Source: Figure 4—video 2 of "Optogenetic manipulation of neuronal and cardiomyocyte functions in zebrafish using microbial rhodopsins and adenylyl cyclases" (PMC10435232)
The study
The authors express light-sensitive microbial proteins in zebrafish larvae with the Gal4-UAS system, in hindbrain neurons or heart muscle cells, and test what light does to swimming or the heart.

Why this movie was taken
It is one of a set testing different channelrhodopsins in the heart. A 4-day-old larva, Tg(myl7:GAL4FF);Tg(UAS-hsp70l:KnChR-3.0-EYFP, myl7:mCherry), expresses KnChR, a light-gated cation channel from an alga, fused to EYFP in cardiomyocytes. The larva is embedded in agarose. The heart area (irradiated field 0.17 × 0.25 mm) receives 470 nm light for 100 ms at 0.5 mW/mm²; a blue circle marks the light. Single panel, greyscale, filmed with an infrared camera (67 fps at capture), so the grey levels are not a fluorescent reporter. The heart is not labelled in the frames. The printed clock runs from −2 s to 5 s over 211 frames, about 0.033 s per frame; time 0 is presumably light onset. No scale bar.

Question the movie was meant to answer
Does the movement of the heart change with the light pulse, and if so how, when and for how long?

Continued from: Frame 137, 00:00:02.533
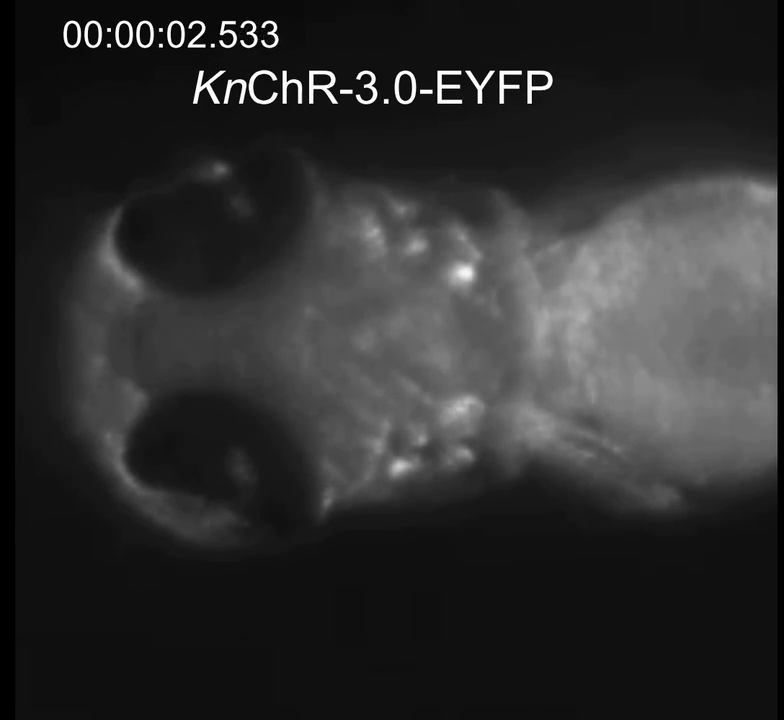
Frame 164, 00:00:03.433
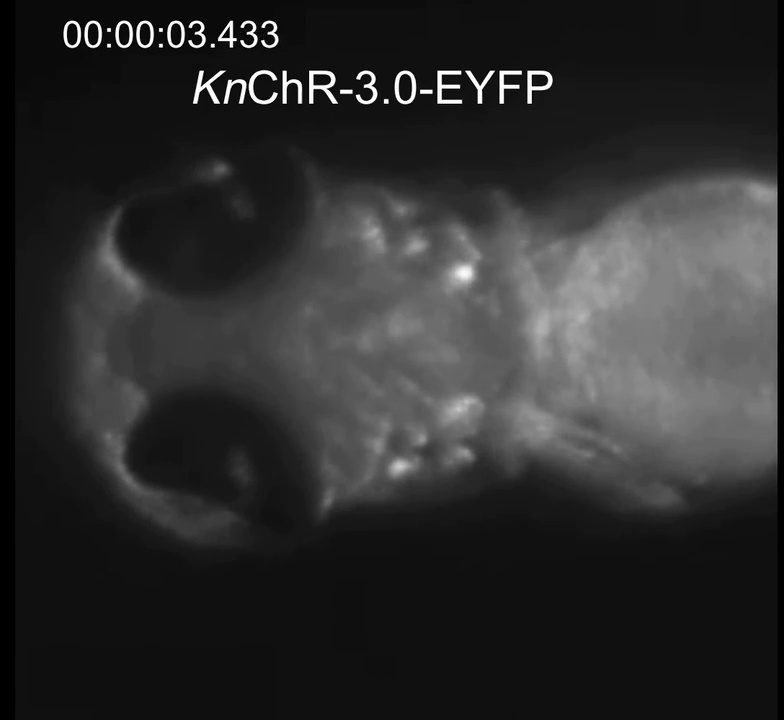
The heart falters for about half a second and then beats strongly again, without the near-complete stillness that followed the light. From 2.533 to 3.066 s the head-side tissue shows no full beat. Its pale patch stays faint, whereas at the preceding rate about two bright patches should have appeared. The yolk-side tissue moves, but weakly: it extends toward the yolk by 2.666 s and makes only a partial withdrawal near 2.8 s. At 3.100 s the head-side patch reappears abruptly and the yolk-side tissue withdraws. The same happens at 3.4 s, leaving the streaked wedge seen at 3.433 s. The gill region and fin base stay still.

The head-side tissue thus goes about 0.8 s between full beats while the yolk-side tissue keeps making smaller ones. Excitation may have crossed poorly to the head-side chamber after the quick yolk-side beats, or contractions in both chambers may have weakened for a few cycles. Leftover KnChR current slowing repolarisation is one possible cause, but the light has been off for over 2 s, so a rebound effect of the pause is also possible. The first two full beats after the lapse are 0.30 s apart.

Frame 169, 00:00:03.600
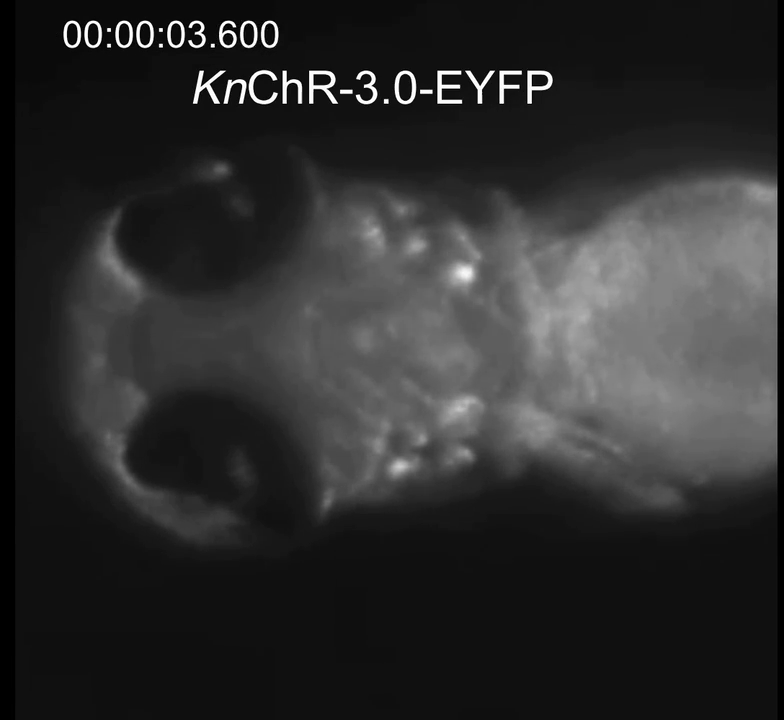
The heart goes through most of one beat in this 0.17 s, and the phases can be followed in order. At 3.433 s the midline tissue is a streaked wedge with a bright patch on its head side and little tissue toward the yolk. The patch shrinks and the streaks soften by 3.500 to 3.533 s, leaving a smoother, rounded form. Meanwhile pale tissue pushes out toward the yolk and is still extending at 3.600 s, next to a darker gap. The gill region and fin base hold still.

The yolk-side tissue therefore grows while the head-side patch fades, and it has not yet drawn back. This is probably the atrium filling with venous blood while the head-side chamber finishes its beat. That would mean atrial and ventricular phases alternate again, but the chambers are too blurred to confirm it. The smooth change suggests the cardiomyocytes are clearing calcium and repolarising normally. The interval contains no full cycle, so it says little about rate by itself.

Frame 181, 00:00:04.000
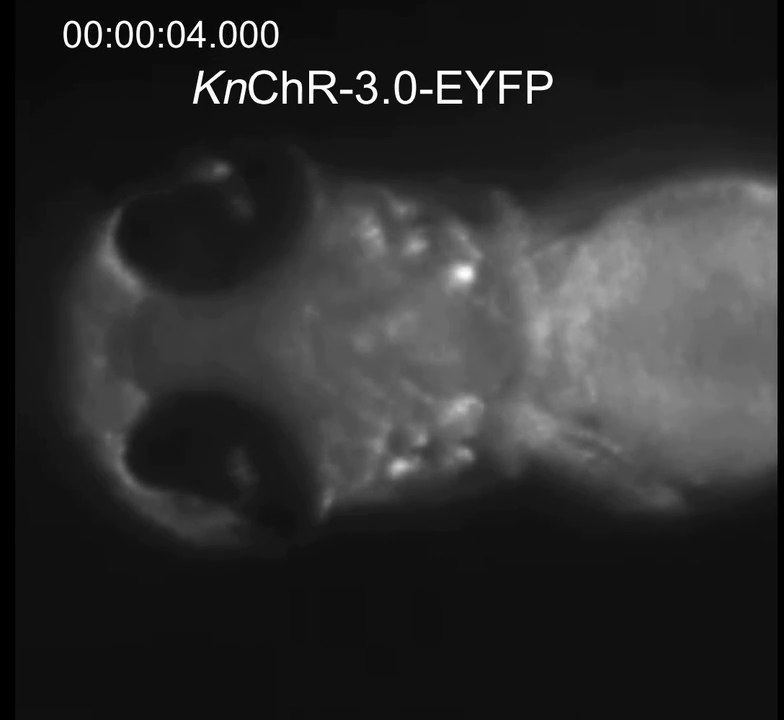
The pacemaker is driving a regular beat 4 s after the pulse, and one full cycle can now be followed with the start of the next. The yolk-side tissue is extended at 3.600 s and withdraws by 3.666 s, opening a darker gap. The head-side patch brightens by 3.700 s, and the tissue forms a streaked wedge by 3.733 s. It breaks into rounder patches by 3.800 s, refills toward the yolk at 3.866 to 3.933 s, and is wedge-shaped with a bright head-side patch again at 4.000 s. The gill region and fin base hold still.

The yolk-side withdrawals at 3.65 and 3.95 s, and the head-side beats that follow each within about a frame, are 0.29 to 0.30 s apart. That is 3.4 beats per second: slower than the quick yolk-side beats near 2.3 to 2.5 s, but still faster than the 2.9 of the baseline. Every yolk-side withdrawal here is answered on the head side, so excitation is probably crossing the heart on each beat. The cardiomyocytes evidently repolarise in time, with little KnChR current left, though force is unmeasured.

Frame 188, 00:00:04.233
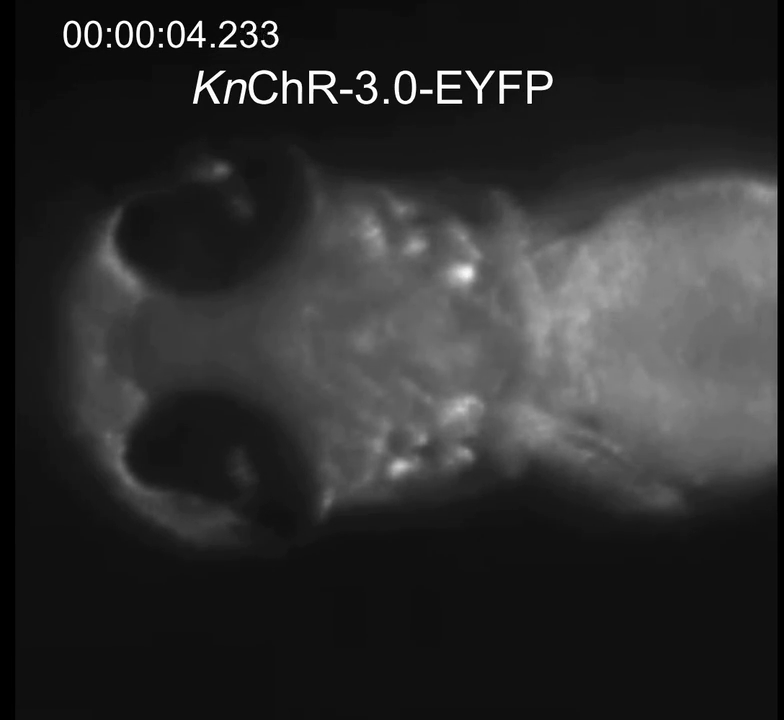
The heart relaxes and refills after the contraction at 4.000 s, on the schedule set by its last beat, so the recovered rhythm is holding. The streaked wedge breaks into softer patches by 4.033 to 4.066 s, and its head-side patch has faded into a rounded pale mass by 4.133 s. Pale tissue meanwhile grows toward the yolk and reaches its fullest extent at 4.233 s, while the gill region and fin base hold still.

The previous beat passed through the same stages at about the same delays, which supports a cycle near 0.30 s. The next wedge would be due between about 4.27 and 4.30 s, so its absence here is not a pause. As at 3.5 to 3.6 s, the yolk-side tissue fills as the head-side patch fades, probably the atrium taking in venous blood while the other chamber finishes its beat, though the borders are not resolved. If so, excitation is again crossing the heart in order, and any remaining KnChR current is too small to block it.

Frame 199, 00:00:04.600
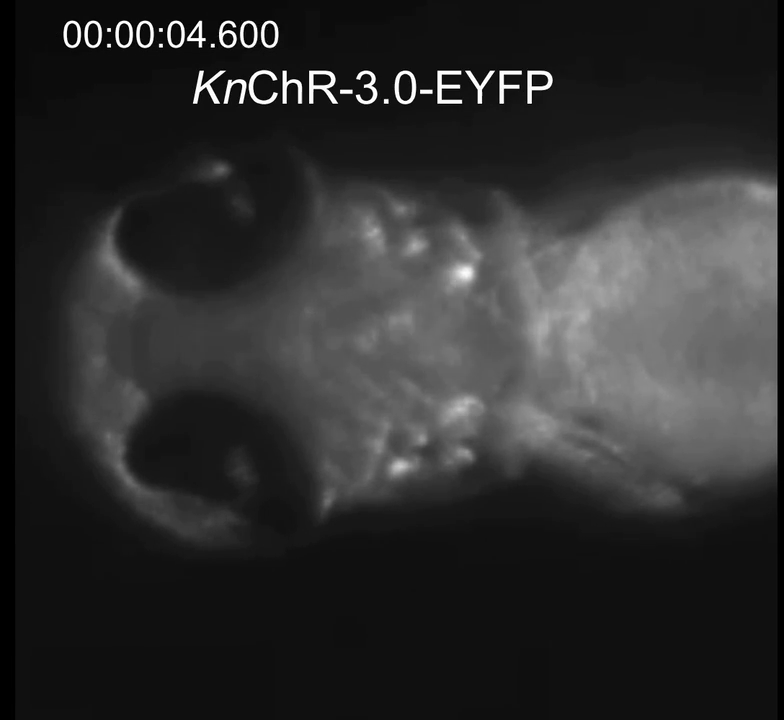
The heart completes another beat and begins the next on schedule, so the recovered pacemaker rhythm is holding 4.6 s after the pulse began. The midline tissue is broad at 4.233 s. By 4.300 s its yolk side has withdrawn and it forms a wedge pointing toward the head, as expected from the previous cycle. It breaks into patches by 4.366 s, rounds up at 4.400 to 4.466 s and is smooth, with a pale lobe toward the yolk, at 4.533 s. By 4.600 s the lobe is gone and the head side is bright and patchy again, while the gill region and fin base hold still.

The wedges at 4.000 and 4.300 s and the patchy form at 4.600 s are each 0.30 s apart, so the rhythm is regular at about 3.4 beats per second, still above the baseline of 2.9. Cardiomyocytes are probably repolarising and clearing calcium in time for each beat, with too little KnChR current left to interfere. Contraction strength remains unmeasured.

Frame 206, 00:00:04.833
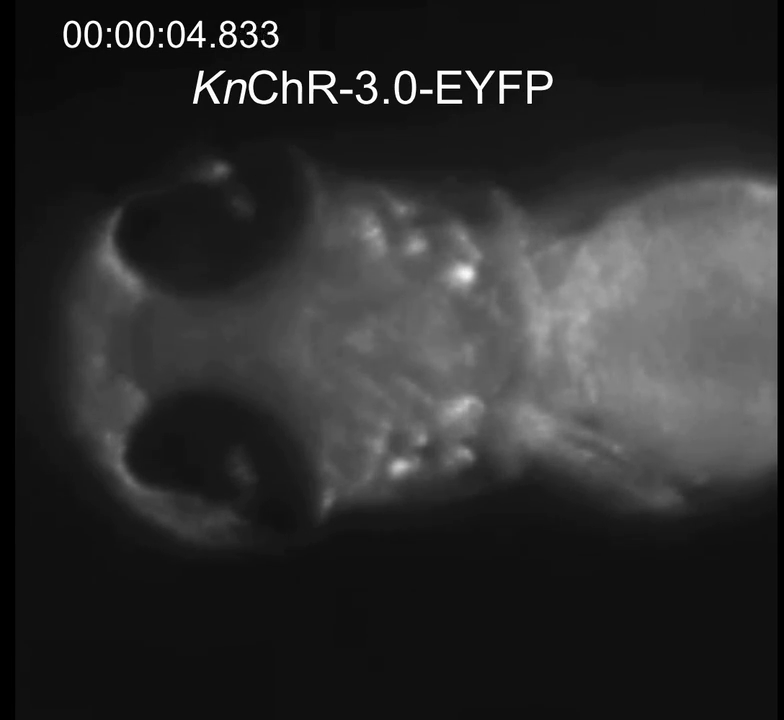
The heart relaxes and refills after the contraction under way at 4.600 s, so the recovered rhythm is still holding 4.8 s after the pulse began. The streaked midline tissue breaks into softer separate patches by 4.666 s. A pale spot appears on its yolk side by 4.666 s and remains at 4.733 to 4.833 s, as the head-side patches merge into a smooth, rounded mass by 4.800 to 4.833 s. The gill region and fin base hold still.

The smooth state returns about 0.30 s after the one at 4.533 s, matching the 0.30 s cycle of the previous beats. The pale yolk-side tissue is probably the atrium filling while the other chamber relaxes and its cardiomyocytes clear calcium, though the chambers are not outlined. Another orderly relaxation supports a reversible KnChR block, with no pause in this interval. It does not show whether each contraction ejects as much blood as before.

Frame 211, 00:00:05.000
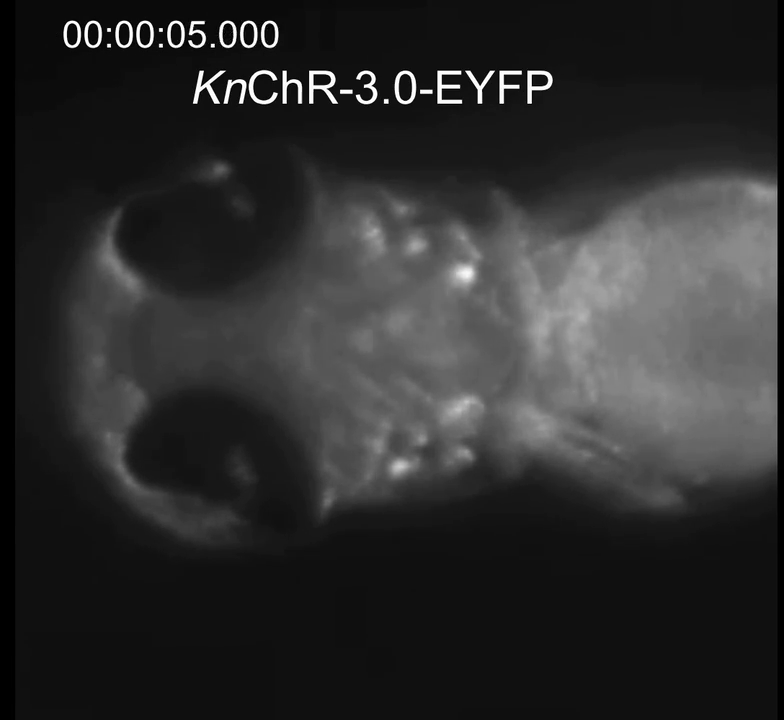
The heart contracts once more and starts to relax as the movie ends, so its own pacemaker has kept the rhythm to 5 s. The smooth, rounded midline tissue of 4.833 s loses its yolk-side spot and gains a bright head-side patch by 4.866 s. It forms a wedge at 4.900 s, with a darker gap opening toward the yolk. It softens through 4.933 and 4.966 s and shows small rounded patches toward the head by 5.000 s, while the gill region and fin base hold still. This beat comes about 0.3 s after the one near 4.57 s, matching the recovered cycle.

Over the whole movie, the pulse stopped regular beating within about 0.1 s and the arrest lasted until about 0.8 s, with no clear light-triggered beat first. Sustained depolarisation through slowly closing KnChR is the likely cause, though membrane voltage was not measured. Recovery was uneven. The yolk-side tissue restarted first and sped up to about 4 beats per second, and the head-side tissue missed full beats near 1.2 s and from 2.5 to 3.05 s. Beating was regular only from 3.1 s, at 3.4 per second against 2.9 before the light. Contraction force and the identity of each chamber remain unresolved.

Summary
The larval heart is paced by spontaneously depolarising cells at its venous inflow; calcium entering with each action potential makes the cardiomyocytes contract. Before the light, the midline heart tissue cycled every 0.31–0.38 s, about 2.9 beats per second. The light marker was present from 0 to 0.100 s and gone at 0.133 s. By 0.100 s the heart wall was almost still, without a clear light-triggered contraction first. A faint head-side spot came at 0.2 s, then only slow change until about 0.8 s. The yolk-side tissue, probably atrium, restarted first at 0.80–0.83 s, and the head-side tissue followed near 1.0 s. Recovery was uneven: the yolk-side tissue sped up to about 4 beats per second, while the head-side tissue missed full beats near 1.2 s and from 2.5 to 3.05 s. From 3.1 s both beat together every 0.30 s, about 3.4 per second.

KnChR probably depolarised the cardiomyocytes and closed slowly, keeping their sodium and calcium channels inactivated until they could repolarise. Shortened KnChR closes with a time constant of up to 130 ms (PMC7902849), and GtACR1 arrests zebrafish heart cells in a depolarised state (PMC6304430). Voltage was not measured here. The eyes, gill region and fin base stayed still, so the movement was the heart's own.

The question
The movie answers this fairly clearly for the main effect: the pulse stops regular beating, reversibly. The heart beats to −0.2 s, is nearly still by about 0.1 s, and makes no full beat until 0.80–0.83 s. Arrest thus begins within about 0.1 s and ends about 0.8 s after light onset, outlasting the light by 0.7 s. Beating then returns unevenly, with a second stretch of weak movement from 2.5 to 3.05 s, and settles by 3.1 s at a rate about 15% above baseline. In single companion movies, hearts with the cation channels GtCCR4 and CrChR2[T159C] paused more briefly, by roughly 0.5–0.6 s at most, and resumed at once near their earlier rate, so the long pause and uneven recovery are not shared by every channel. Contraction force and chamber identity remain unresolved. With one pulse and no channel-negative larva, the movie alone cannot prove that KnChR caused the arrest.

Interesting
1. No clear extra beat preceded the arrest; only a faint head-side change appeared at 0.2 s. The cardiomyocytes may have been refractory when the light came on, or a weak beat may have been triggered late. The last beat before the light was also small in the head-side tissue. Confidence is moderate to low. Delivering pulses at set phases of the beat while imaging voltage would test this.

2. The heart tissue changed shape slowly during the arrest (0.4–0.8 s). The muscle may have been relaxing as calcium was cleared, or venous blood may have been filling the chambers. In the companion calcium movie, a KnChR heart under sustained blue light stayed almost still with a wide atrium for the first second, and fluorescence rose only after 2–3 s, which favours filling over a fast calcium-driven contraction. I am fairly sure of the slow change but not of its cause. Tracking blood cells with a labelled heart wall would separate these.

3. The yolk-side tissue restarted first and twice beat without a full head-side response, the second time after its fastest beats, 0.23 s apart. This may be a passing failure of excitation to cross from atrium to ventricle, with leftover current both hastening the pacemaker and slowing ventricular recovery. The timing is well supported; the cause is a guess, with low to moderate confidence, because the chambers are blurred. Repeated pulses with atrium and ventricle labelled, or light confined to one chamber, would test it.

